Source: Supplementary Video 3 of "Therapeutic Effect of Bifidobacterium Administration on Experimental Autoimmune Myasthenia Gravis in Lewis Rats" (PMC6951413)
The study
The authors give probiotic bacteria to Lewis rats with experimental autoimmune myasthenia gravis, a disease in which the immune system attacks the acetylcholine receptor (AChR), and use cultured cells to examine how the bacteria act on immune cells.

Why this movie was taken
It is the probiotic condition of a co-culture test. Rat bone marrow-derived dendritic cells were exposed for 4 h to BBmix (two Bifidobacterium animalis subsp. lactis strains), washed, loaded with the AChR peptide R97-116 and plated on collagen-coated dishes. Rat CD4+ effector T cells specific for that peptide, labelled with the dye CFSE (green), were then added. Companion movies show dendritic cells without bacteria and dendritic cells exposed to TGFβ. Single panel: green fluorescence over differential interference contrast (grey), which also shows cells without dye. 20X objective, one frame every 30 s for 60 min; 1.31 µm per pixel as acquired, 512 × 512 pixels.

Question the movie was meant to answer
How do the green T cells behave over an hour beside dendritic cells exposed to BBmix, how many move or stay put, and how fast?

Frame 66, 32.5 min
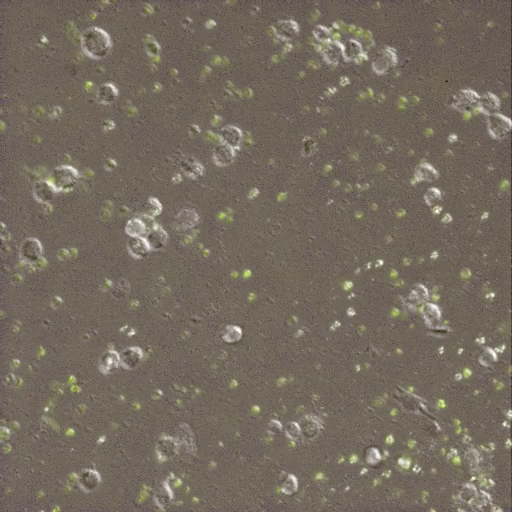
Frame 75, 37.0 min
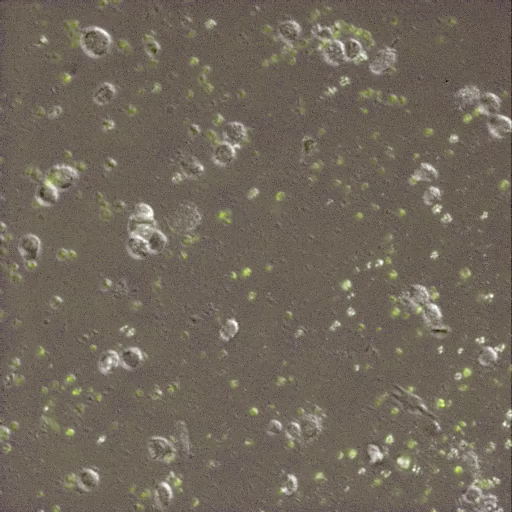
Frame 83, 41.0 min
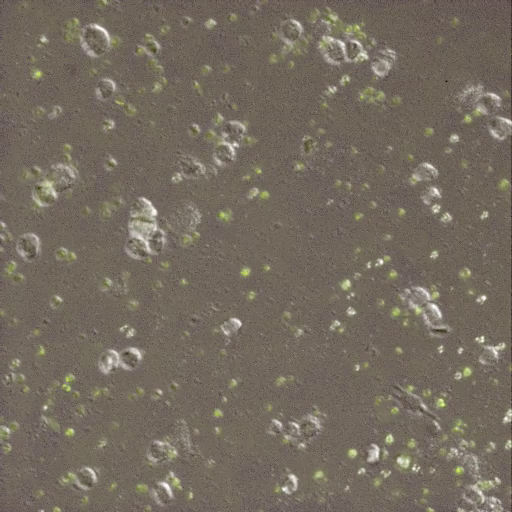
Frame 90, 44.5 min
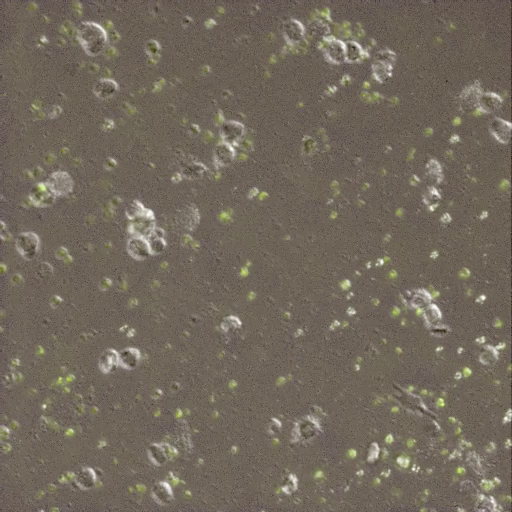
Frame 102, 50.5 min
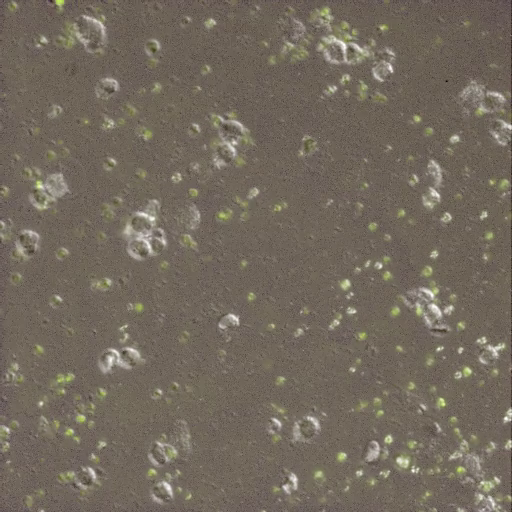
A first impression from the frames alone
Abrupt loss of raised form spreads through the dendritic cells, isolated at first and then in quick succession. Seen: single cells change within about a minute from raised, rimmed bodies into low granular discs or patches near 30.5, 36.5 and 41.5 min, and many follow after 50 min. The left-edge cell widens slightly, becomes granular and is a faint remnant within 1.5 min. Inference: swelling followed by loss of contents fits lytic death better than spreading for that cell. The spaced early events and crowded late ones could reflect a delayed response to 4 h with BBmix, a signal passed from dying cells, or worsening chamber stress. My notes record that the cells followed in the no-bacteria movie stay raised, but each condition is one movie.

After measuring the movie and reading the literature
Dendritic cells collapse abruptly late in the movie
In the last half hour of the one bacteria-exposed movie, about 23 of 37 large undyed cells, probably dendritic cells (15 of them clearly), abruptly lose their raised shape and were not seen to regain it, which looks like cell bursting, though no death dye was used and the cause is untested.

No death dye and no second BBmix dish exist, so neither death nor its cause can be proved here. What can be seen is an abrupt change of form. About 23 of 37 large undyed cells, probably dendritic cells, lose their raised rim between frame 63 and the end, 15 of them clearly; a clear change takes 0.5 to 1.5 min. The count is by eye and unblinded. An automatic relief measure confirms five isolated cells, with drops of 42 to 65%, but misses several that are clear by eye. Focus softens slowly, yet neighbours keep their rims in the same frames and there is no step at the burst.

Lytic death is the best reading for most of the 15 clear cells. None was seen to recover, three of the early ones during 19 to 29 min, and the lower-left cell almost vanishes. Published lytic death ends in the same way, with loss of mass and, in macrophages, a rounded nucleus. Against this, disc texture does not separate discs from raised cells, one disc changes outline and another shifts, and many late events have under 5 min of follow-up. Live flattening therefore remains possible, although in the TGFβ movie it looks different, with sharp moving edges. Swelling is visible in one cell only, so pyroptosis cannot be named.

The first reader's "spreads" fails. Events become more frequent, but the late burst is no tighter than a smooth rise predicts, and neighbours do not fail together, though few pairs are close enough for a strong test. Green T-cell contact did not distinguish 14 collapsing cells from 12 survivors. A factor acting across the field fits better.

The cause is untested. The no-bacteria movie shows at least 2 of about 32 such events, with coarser sampling; the TGFβ movie shows one possible event among 22 sites. The movies differ, but one dish per condition cannot assign the difference to BBmix. T-cell counts hold steady, which speaks against a shock lethal to all cells, not against selective stress.

The text passages, Figures 4 and 6 and the supplement do not mention collapse. The paper's motility difference is present at 10 min, before any logged event. The nearest dendritic-cell result is death about 72 h after LPS, with viability kept at 24 h. What is new is therefore small: a late collapse in one BBmix movie, worth repeating with propidium iodide and unimaged wells.

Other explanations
1. Live spreading or flattening (about 20%). For: broad discs persist, one changes outline, texture test does not exclude it, TGFβ-movie cells flatten. Against: live flattening in Video 4 keeps sharp, moving outlines and can reverse; 0 discs in the main movie were seen to re-round; lower-left cell almost vanishes.
2. Focus or display artefact as the whole cause (under 3%). For: slow loss of debris sharpness. Against: no step; neighbours keep rims.
3. Death passed from cell to cell (about 5%). Against: no space-time clustering, burst cells 371 px apart by median versus 295 px for all events. Limited power (7 pairs within 40 px); a fast long-range signal is not excluded.
4. Killing by the green T cells (about 7%). For: some collapsing cells touch them. Against: dye-positive area around 14 collapsing cells is no greater than around 12 survivors (p = 0.72; small sample); at least 3 of the 14 had none nearby; Video 2 has more T cells and few events.
5. Pyroptosis: cannot be told from other lytic death. Swelling seen by eye in 1 cell only.
Rivals 3 and 4 concern the trigger and are not exclusive of lytic death.

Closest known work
Nearest by morphology: PMC6994697 (opened). Same: swelling, rupture and steep mass loss as the visible end of lytic death. Differs: prostate cell lines, drug triggers, confirmed with dyes.
PMC6294780 (opened): pyroptosing macrophages, nuclei round up at rupture, a possible source of round discs. Differs: inflammasome triggers, dyes.
Nearest by cell and stimulus: PMC6362406 (opened): mouse dendritic cells die about 72 h after LPS; cited work links it to glucose use. Differs: another stimulus, flow cytometry, viability kept in the first 24 h, which speaks against simple transfer to the 18-20 h seen here.
PMC5976463 (opened): same group, rat dendritic cells with probiotics for 4-8 h, maturation and TGFβ; no death result in passages returned.
PMC9552907 and PMC7093418: abstracts only.
Left as new: only the sight of many undyed cells collapsing late in one BBmix movie; lytic death itself, and late death of activated dendritic cells, are known.

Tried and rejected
Cell-to-cell spread (Mantel, Knox: none; low power at short range). Burst beyond a smooth rise (p = 0.27). T-cell contact as trigger (p = 0.72). Swelling from segmented area (too noisy). Automatic relief-drop detector (supports 5 isolated cells, misses several clear ones and gives a false low in a survivor). Texture persistence as live/dead test (does not discriminate). Not run: blinded scoring, the same automatic measure on Videos 2 and 4, equal frame sampling across movies. Literature searches found no direct report of bifidobacterium-induced dendritic-cell lysis, but cover titles and abstracts of open papers only.

